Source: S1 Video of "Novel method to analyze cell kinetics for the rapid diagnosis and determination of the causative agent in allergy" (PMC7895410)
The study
The authors develop a test (HiSAT) in which human granulocyte-rich cells from volunteers without allergy are exposed to a gradient of a patient's serum, or of supernatant from cultured lymphocytes, and filmed in an optical chemotaxis chamber (EZ-TAXIScan). Cell velocity and distance travelled are measured.

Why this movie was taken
It is the control for a set of five movies; the other four use sera from patients P3 to P6. The sample here is culture supernatant of a volunteer's lymphocytes incubated with phytohemagglutinin (PHA), a lymphocyte stimulant. Cells are loaded in the lower well and sample is added to the upper well; the observation area lies between them (gradient length 250 µm, depth 4 µm). Single panel, unlabelled cells, colour camera image, no fluorescent marker. Images were recorded every 2 min over 240 min, but the interval between the 25 frames of this file and the period they cover are uncertain. No scale bar or clock is visible in the two frames checked.

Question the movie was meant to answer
How do the granulocyte-rich cells behave over time when PHA culture supernatant is in the upper well?

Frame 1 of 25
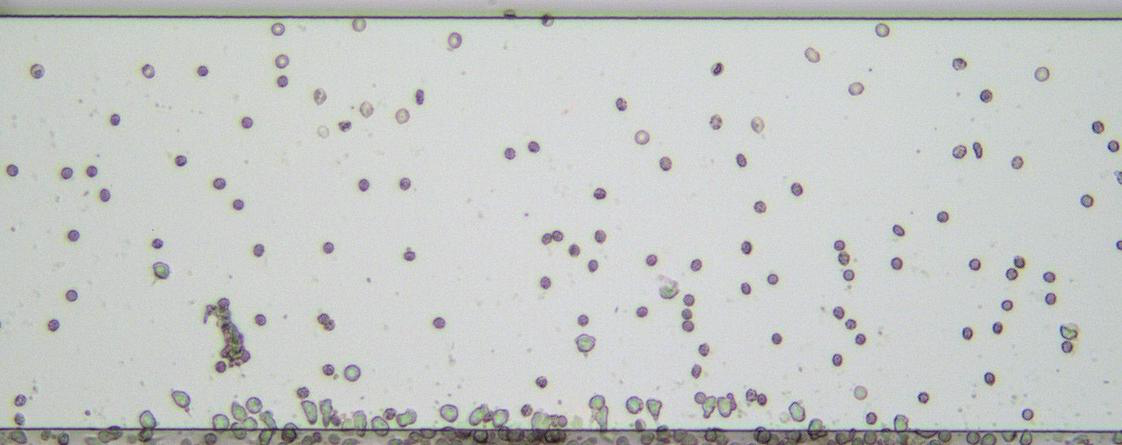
Human granulocytes, mostly neutrophils in such preparations, sit at the edge of the lower well, facing a 4 µm-deep gap across which a gradient should form from the PHA supernatant. PHA-stimulated lymphocytes are known to release cytokines and chemokines, such as CXCL8, and residual PHA may also be present. Neutrophils sense chemoattractants through G-protein-coupled receptors. Actin polymerisation then pushes out a front toward the higher concentration while myosin contracts the rear. The experiment asks whether this supernatant makes the cells polarise and migrate, and how fast and how far.

At this point the response is at most beginning. The larger cells, probably granulocytes flattened by the shallow gap, crowd along the starting edge; some are rounded, others pear-shaped or angular, suggesting early polarisation. Only a few lie farther into the gap, one with a ragged, thin extension, and a single frame cannot show whether they crawled or were carried there during loading.

The many small, uniform discs scattered throughout are probably residual erythrocytes, about 7 µm across if the gap spans 250 µm. A few pale rings may be red cells losing haemoglobin. Erythrocytes cannot crawl, so they should reveal passive flow. The irregular clump is probably aggregated cells or platelets.

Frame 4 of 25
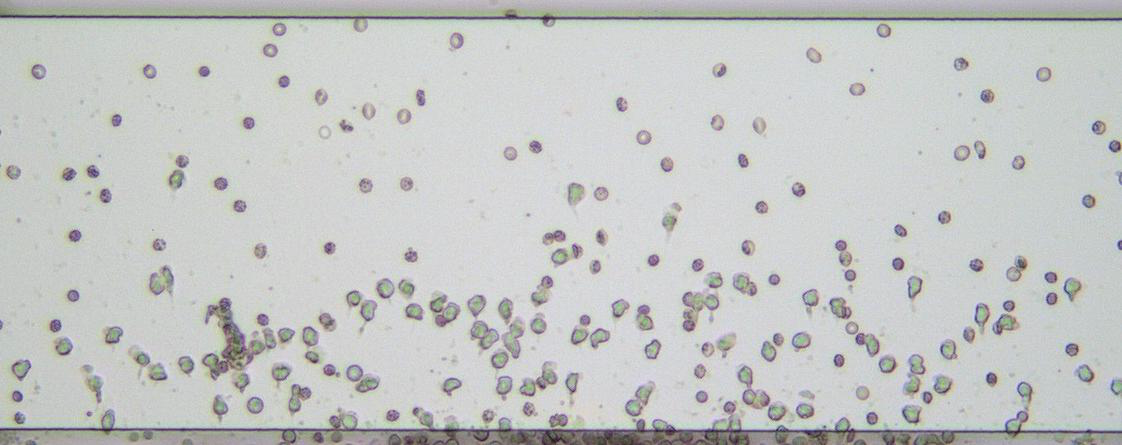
The granulocytes are now migrating into the gap: their main front has left the lower-well edge and advanced about a third of the way, with a few leaders near or just past halfway. Most neighbouring erythrocytes kept their places, so bulk flow cannot explain this. The leukocytes are crawling.

Many are polarised, with a broad front toward the upper well and a thin tail trailing toward the start. That fits actin pushing the front while myosin retracts a rear still stuck to the surface. Their common heading suggests they are reading a gradient, although loading from one side would also make randomly motile cells spread this way. The front advances at a fairly steady pace while new cells keep entering, so this is a population response.

The early cells farther in have also crawled on, so they were motile, whatever carried them there. Some erythrocytes turn paler and more ring-like, through flattening or haemoglobin loss.

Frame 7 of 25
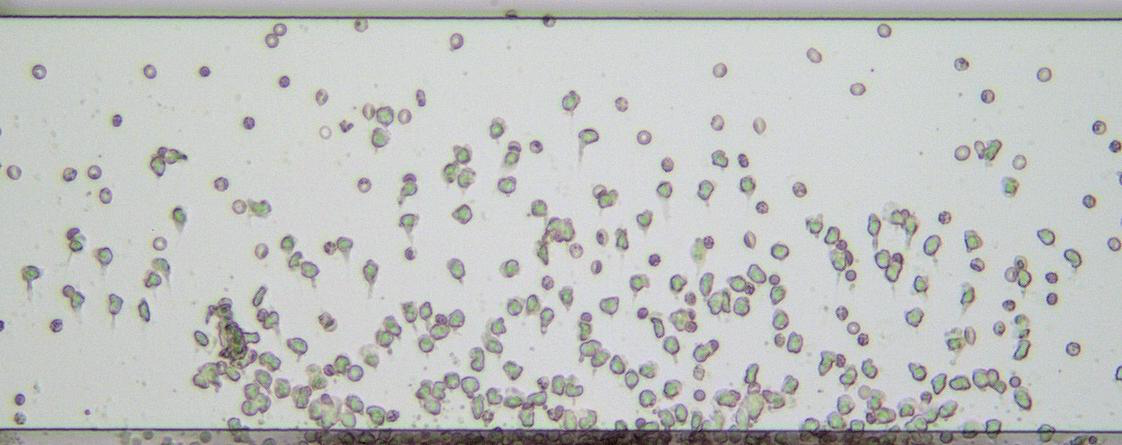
The granulocytes keep crawling toward the upper well while recruitment from the lower well increases. The first cohort has spread from a loose band into a staggered population, its leaders about three-quarters of the way across but none yet at the far edge. Behind it, a denser wave fills the starting side. The central leading row gains roughly 25 µm per recorded frame, with no obvious slowing.

Many advancing cells have a broad front and a thin trailing uropod, and most keep the same heading even where neighbours are sparse. This persistence favours chemotaxis over random spreading, though only a uniform-concentration control would settle it. The spread probably reflects different entry times and speeds. The second wave may simply follow the crowd that has thickened along the lower-well edge, or respond to a steepening supernatant gradient, or to relay signals such as LTB4, which chemotaxing neutrophils secrete in other systems (PMC8262914).

Most erythrocytes stay put, again arguing against flow; a few shift slightly where leukocytes press against them. Granulocytes also gather around the clump, through adhesion, attraction or simple obstruction.

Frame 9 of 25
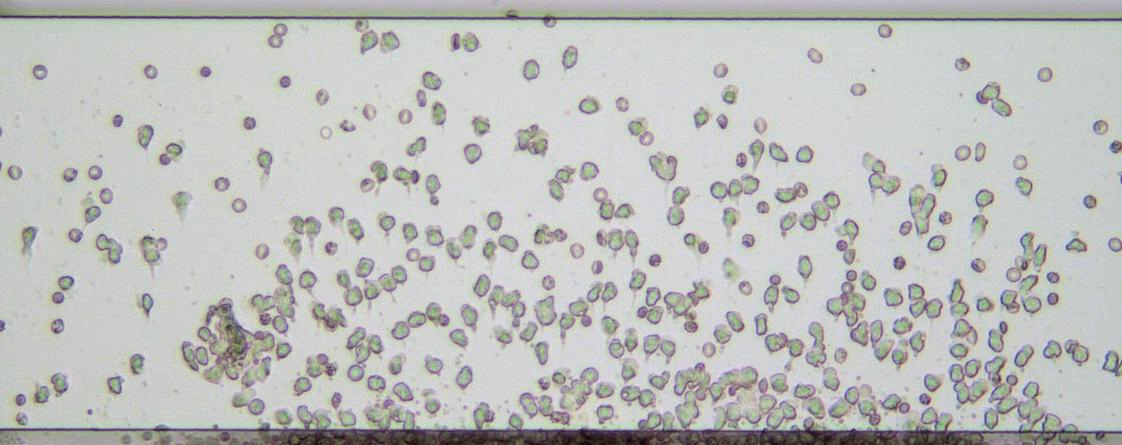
The granulocytes now span almost the whole gap. The first arrivals, still apparently in view, have come within a cell diameter or two of the upper-well edge, while a dense second wave has crawled out to about halfway. Rows of this wave advance about 20–30 µm per recorded frame, much like the first cohort, so later entrants still appear to sense a directional cue despite many cells ahead of them.

Not all cells keep pace. In the sparse flank beyond the clump, several polarised granulocytes slow or stall, and one becomes pale and triangular, probably spreading thin while its tail stays attached. Being polarised is therefore not enough to move: stronger adhesion, receptor desensitisation or a weaker local cue could hold them back.

More granulocytes now surround the clump, which stays put. This resembles neutrophil swarming, where LTB4 recruits neighbours in other systems, but obstruction and adhesion remain possible. The mostly fixed erythrocytes again argue against flow.

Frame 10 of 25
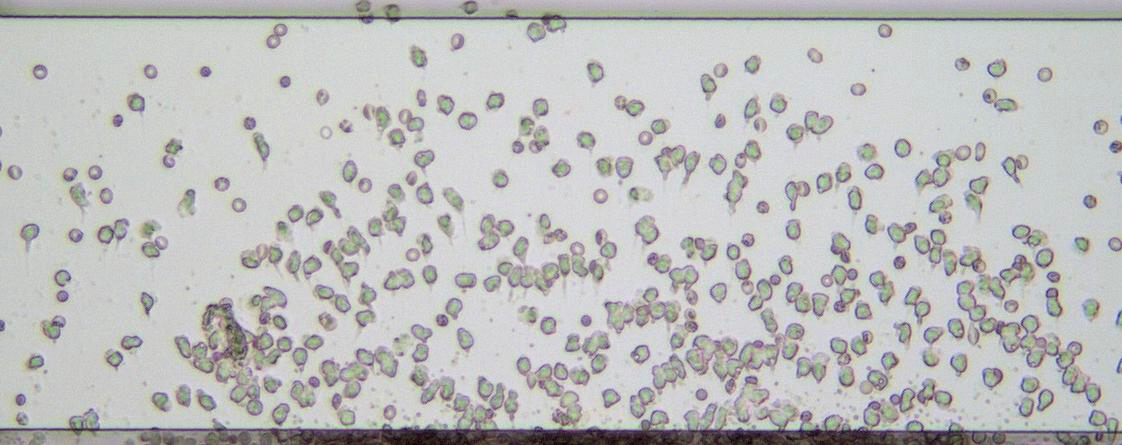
The first granulocytes complete the crossing: three that were just short of the upper-well edge now lie beyond it, and two more have reached it. An erythrocyte beside one of them stayed behind, so these cells crawled out rather than being washed out. Each gained about 20 µm, so they show no obvious slowing near the source, as would be expected if the cue still rises there.

Behind them, the second wave moves up by a similar amount. Several of its cells now travel side by side in short rows, fronts aligned and thin tails trailing. Similar entry times and speeds under a shared cue could produce this; adhesion between neighbours may add to it.

In the flank beyond the clump, one polarised cell barely moves while another advances about 20 µm, so stalling there is cell-specific rather than a local loss of the gradient. The pale triangular cell has changed shape but hardly moved, so it is probably still active, with weak traction or a held tail. Granulocytes remain gathered around the clump.

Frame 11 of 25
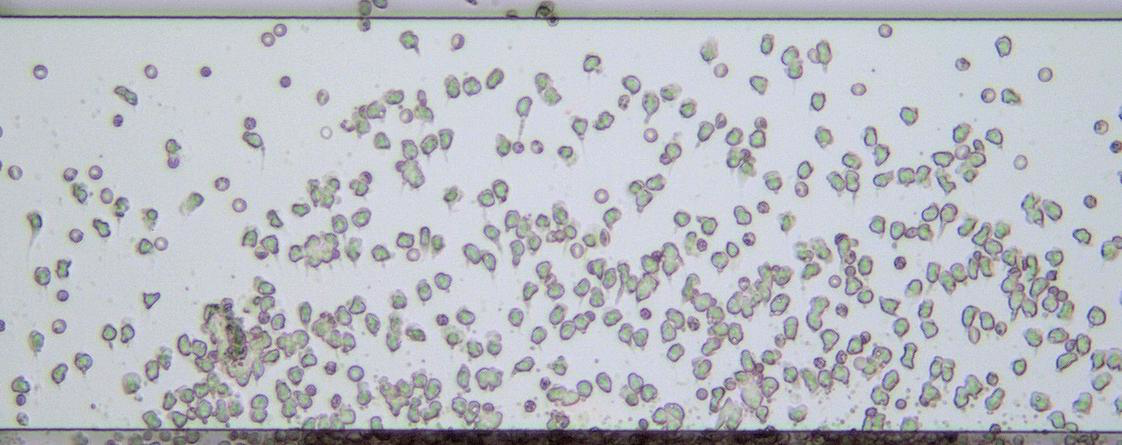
The granulocyte response stays strong in the centre of the gap, where the leading rows of the second wave crawl another 20–30 µm and reach or pass the midline, while cells keep filling in behind them. The pale erythrocyte rings among them remain in place, so the leukocytes are passing them under their own power.

The side-by-side rows loosen as they advance: neighbours separate and become staggered but keep a similar heading. This favours individually steered cells over a firmly adhering sheet. One cell has drawn out a long, thin rear, probably because its tail is still attached while its front pulls ahead.

Near the upper-well edge the pace varies. Some leaders gain about 20 µm, but at least one moves only about 5 µm. In the flank beyond the clump, most polarised cells gain less than 10 µm, and one lies crosswise. My earlier view that stalling there was purely cell-specific now looks too strong; a weaker local cue or greater adhesion could also contribute.

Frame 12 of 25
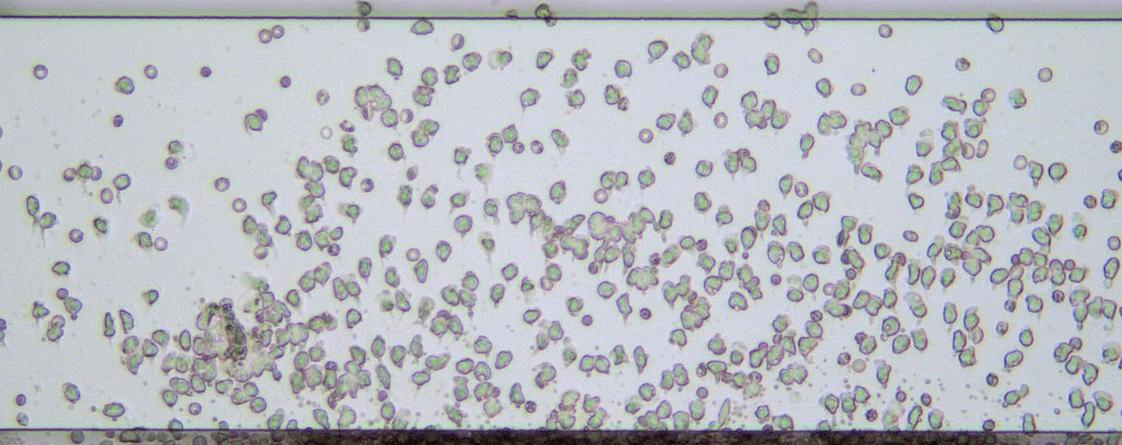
The granulocytes keep migrating, and more reach the source side. Three polarised neighbours and a fourth cell farther along, all just short of the upper-well edge, now appear on or beyond it, with another about to arrive. Fixed erythrocytes beside their paths again show active crawling. The second wave fills the middle and upper parts of the gap, many of its cells with thin tails trailing toward the start, so the directional cue still appears effective.

Individuals are hard to match in the crowded centre, but several groups move up about 20–30 µm. Granulocytes bunch into small clusters while others disperse. Shifting neighbours suggest temporary contacts or traffic jams, perhaps with weak adhesion; lasting aggregates are less likely.

In the flank beyond the clump, some cells probably advance 10–20 µm while others barely move or shift sideways. This mixture weakens the idea of a uniformly lost local cue. The clump keeps its collar of granulocytes, still compatible with attraction, adhesion or obstruction.

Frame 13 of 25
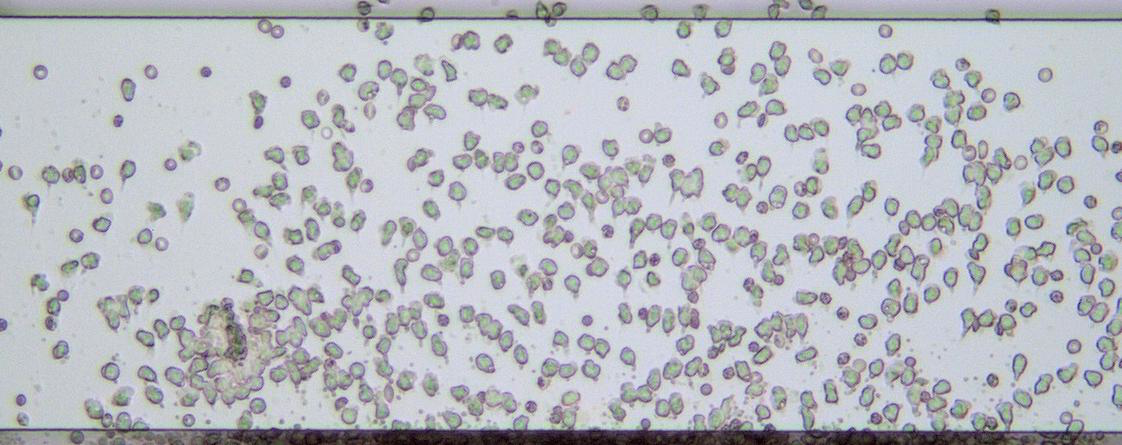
The granulocytes keep crossing while the second wave spreads deeper, and the half of the gap nearer the upper well is now clearly fuller. A few more reach that edge, as others still emerge from the lower well, so the cue attracts late entrants too. Pale erythrocyte rings near both flanks hold position, and most red cells in the crowded middle barely shift, confirming active crawling.

Speed varies between close neighbours. One granulocyte, recognisable by a bright vacuole-like spot and a small knob at its rear, gains only about 10 µm, while cells beside it probably advance 20–25 µm. Since they share nearly the same gradient, differences in adhesion, rear retraction or activation state are likelier causes. Central clusters rearrange as they move, again suggesting brief contacts.

Beyond the clump, most polarised cells, including the pale triangular one, remain almost stationary. This persistent stalling suggests strong adhesion or a weak local cue. The granulocyte collar persists around the clump.

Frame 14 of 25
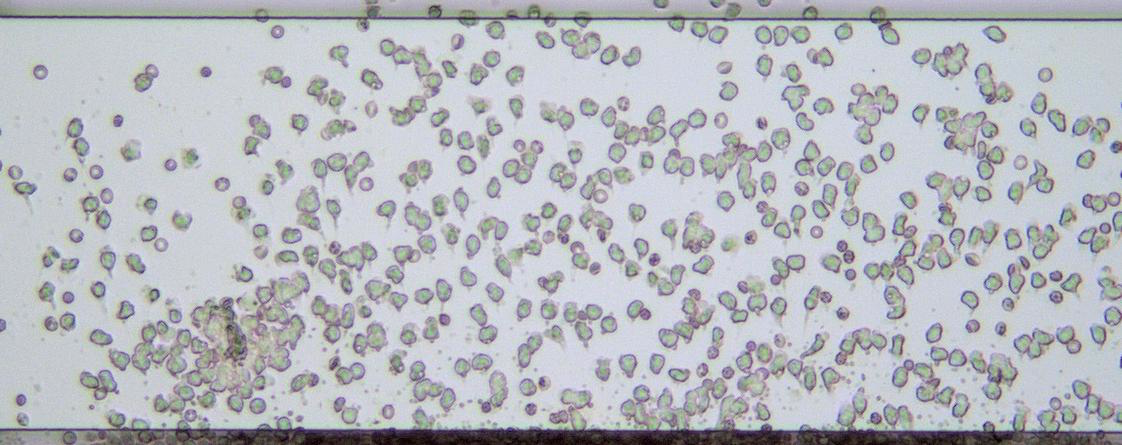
The second wave's front is now reaching the source edge: many granulocytes lie within about a cell length of it, and several are on or beyond it. Behind them the gap stays populated down to the lower well, so recruitment and directional crawling continue.

In the right-central area, a knot of granulocytes around a few erythrocytes has broken up. The leukocytes moved on, leaving three red cells almost where they were. That supports temporary contact or a traffic jam there, rather than lasting adhesion. Other bunches persist or form nearer the source, perhaps because cells slow or pile up.

The cell with the bright spot probably gains under 10 µm again, so its slowness looks persistent. Two others draw out long tails, suggesting rear detachment lags behind the front.

Beyond the clump, some granulocytes probably gain 10–20 µm while the pale ones stay nearly still, so stalling is not uniform there. The collar looks denser, compatible with local recruitment or obstruction.

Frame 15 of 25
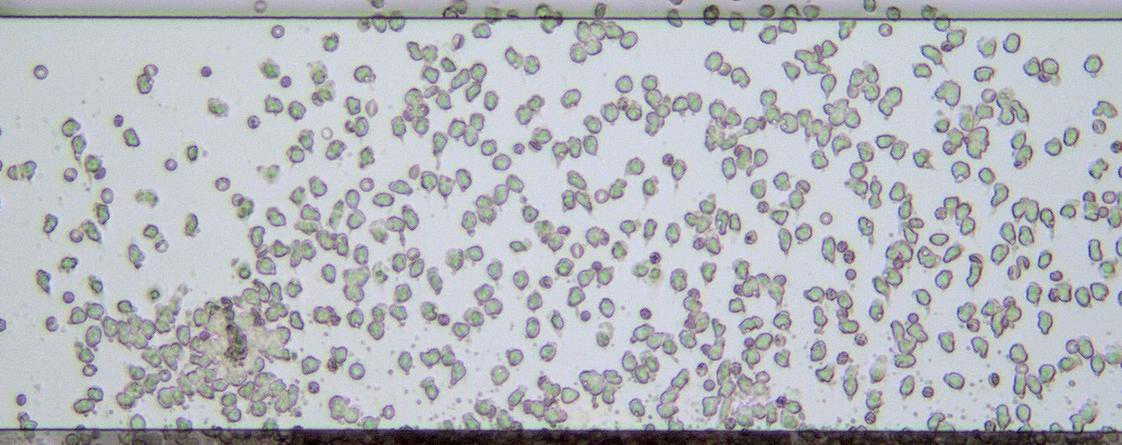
The granulocytes keep migrating toward the source and now populate the whole gap, from a busy lower-well edge to the upper-well edge. There is still no obvious sign that the cue has faded.

A tight knot right of centre has opened into separable cells, apparently after moving up about 15 µm. The erythrocyte it surrounded stays nearly in place, and another granulocyte now lies against it. Farther ahead, a chain of touching cells has also been rearranged. These bunches therefore look like passing traffic, perhaps with weak adhesion, rather than stable aggregates. One erythrocyte nearby may have shifted several micrometres while its neighbours stayed fixed, which fits a push from a passing cell better than flow.

The cell with the bright spot has almost stopped, gaining only about 3 µm. It is slowing while neighbours pass it, so its own adhesion or activation state is a likelier cause than a lost gradient. Beyond the clump, a few granulocytes probably advance 10–20 µm, so motility there is reduced but not abolished. The collar persists around the clump, although some cells on its source side seem to be moving away, making permanent trapping of every cell unlikely.

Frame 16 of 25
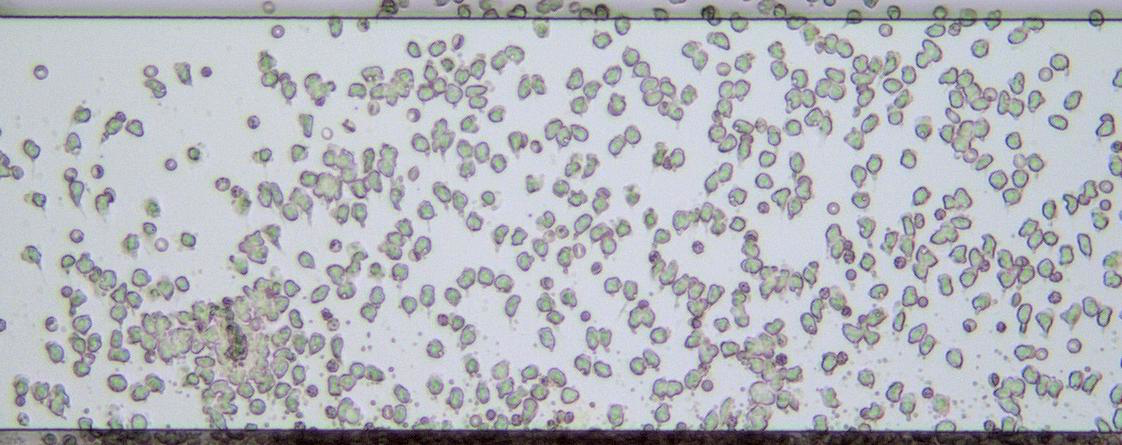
The granulocytes are still responding, and the cells that had lagged in the flank beyond the clump are now moving more. Several polarised cells there probably gain about 15 µm with tails pointing back to the start. The flank has been filling since about frame 13 and now holds more than twice as many granulocytes as at frame 9, while cells thicken along the lower-well edge beside it. A late supply of cells to that stretch could therefore explain the recovery as well as a strengthening local cue. A few pale ones still barely shift, so my idea of persistent stalling there now applies only to some cells.

In the centre, a loose chain advances about 20 µm, leaving a sparser band behind it. Recruitment looks uneven there, although the number of cells in the central starting third has hardly changed.

Granulocytes brush past erythrocytes without carrying them off. One red cell stays put while the granulocyte beside it leaves and another takes its place, supporting active crawling and brief contact.

Another group stays bunched as it moves toward the source. The clump keeps its collar, though neighbouring cells on its flank side probably advance about 20 µm, so not all are trapped.

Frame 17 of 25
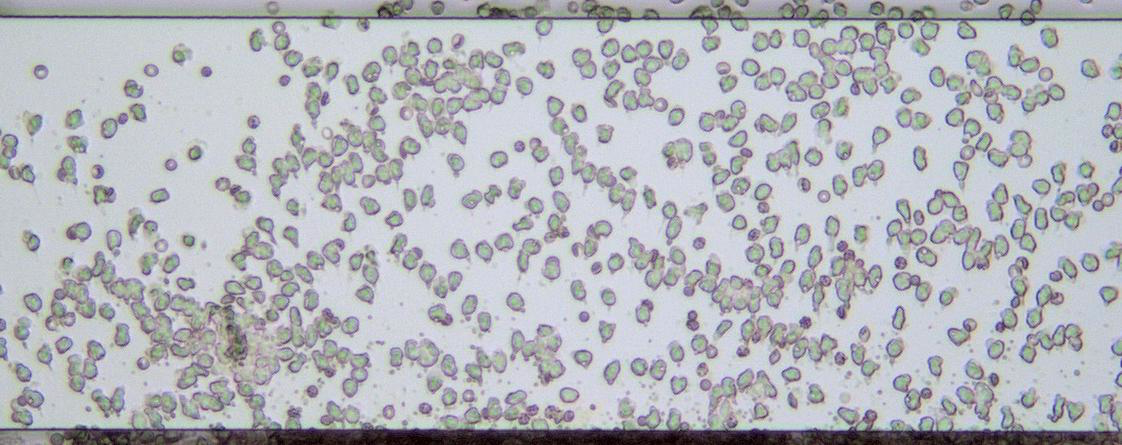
The granulocytes keep crawling toward the source. In the centre, a row of three probably advances about 15–25 µm and loosens, while a neighbour trailing a thin tail may gain slightly more. This resembles the earlier pace, so the cue still seems effective. More granulocytes also collect just short of the upper-well edge and on it.

Several erythrocytes stay almost fixed while their granulocyte neighbours change. One red cell is left exposed as the granulocyte beside it moves on, and another loses one neighbour and gains a different one. A pale ring now looks crescent-shaped against a granulocyte, either indented or partly covered. These contacts are brief, with no sign of flow.

Behind the central rows, the lower-well side is sparser in places, but other stretches still supply cells and the total there is no lower. Recruitment is therefore uneven rather than clearly declining.

Beyond the clump, several polarised cells again gain about 15 µm, so their recovery persists. The collar remains but spreads toward the source and sideways, which suits temporary obstruction or weak adhesion better than complete trapping.

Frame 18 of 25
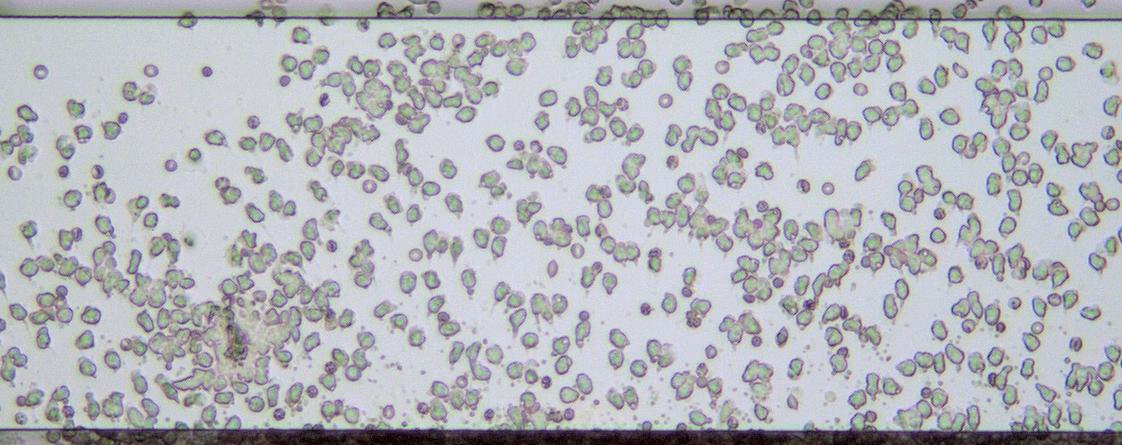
The granulocytes keep crawling toward the source at close to their earlier pace. In the centre-right, a group around several erythrocytes probably moves about 25–30 µm while staying loosely together. It leaves at least two red cells almost in place, so most contacts still look like passing traffic.

A few erythrocytes do move. A pale ring shifts about 5 µm toward the source while the red cell beside it stays put, and another, ringed by granulocytes, probably moves about 7 µm. Such local shifts suggest pushing or weak adhesion to crawling cells, possibly helped by residual PHA, a lectin that can bind red and white cells. My earlier statement that granulocytes do not carry red cells along may therefore be too absolute.

Some leukocytes seem to be dying. Just source-ward of the clump, a small, round, compact cell stays in place and loses its sharp outline, becoming a smudged remnant, probably a shrunken cell whose membrane is failing.

The collar becomes a broad, crowded ring around a pale granular area. Local recruitment or overlapping, spread cells could explain this; swarming remains unproven. Recruitment continues from the lower well, and one granulocyte from the sparse flank probably reaches the source edge.

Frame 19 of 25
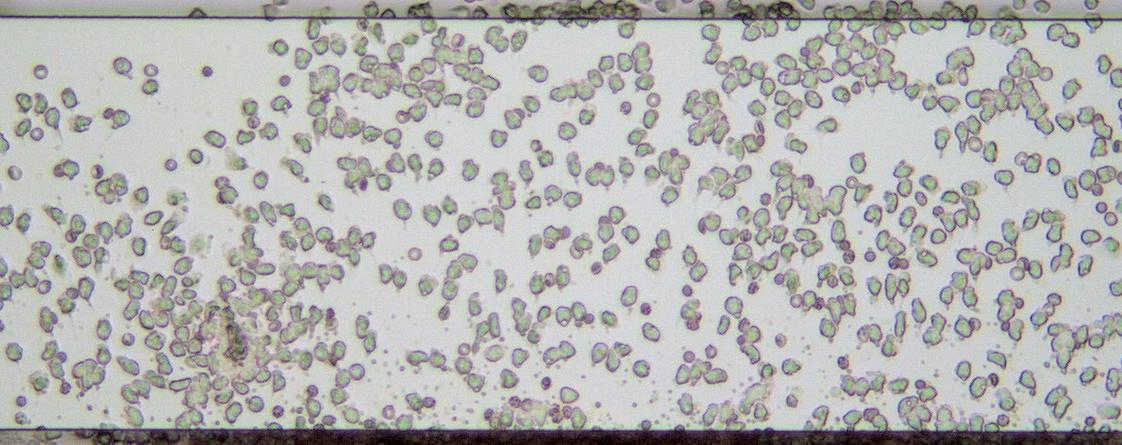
The granulocytes keep migrating toward the source, and contacts between them keep forming and breaking. In the right-central area, a tight knot around an erythrocyte loosens into four distinguishable cells after advancing about 25 µm. The red cell probably stays behind, deformed into a crescent against another granulocyte. Nearer the source, several granulocytes gather into a larger bunch, probably because faster cells catch up with slower ones or weakly adhere.

Most erythrocytes still hold position, including one now exposed and one newly half-covered by a granulocyte. A pale ring, however, shifts about 7 µm sideways while another stays fixed, and a formerly isolated red cell moves about 5 µm toward the source as granulocytes surround it. These unequal shifts fit crawling cells pushing or dragging them better than flow, so only untouched red cells are reliable flow markers.

The remnant near the clump has faded to a pale, outline-free ghost, as expected after lysis, and no granulocytes gather on it. The source edge remains crowded, but the lower-well side of the centre is patchy, supporting uneven recruitment. Some pale flank cells still lag, and the clump keeps its collar.

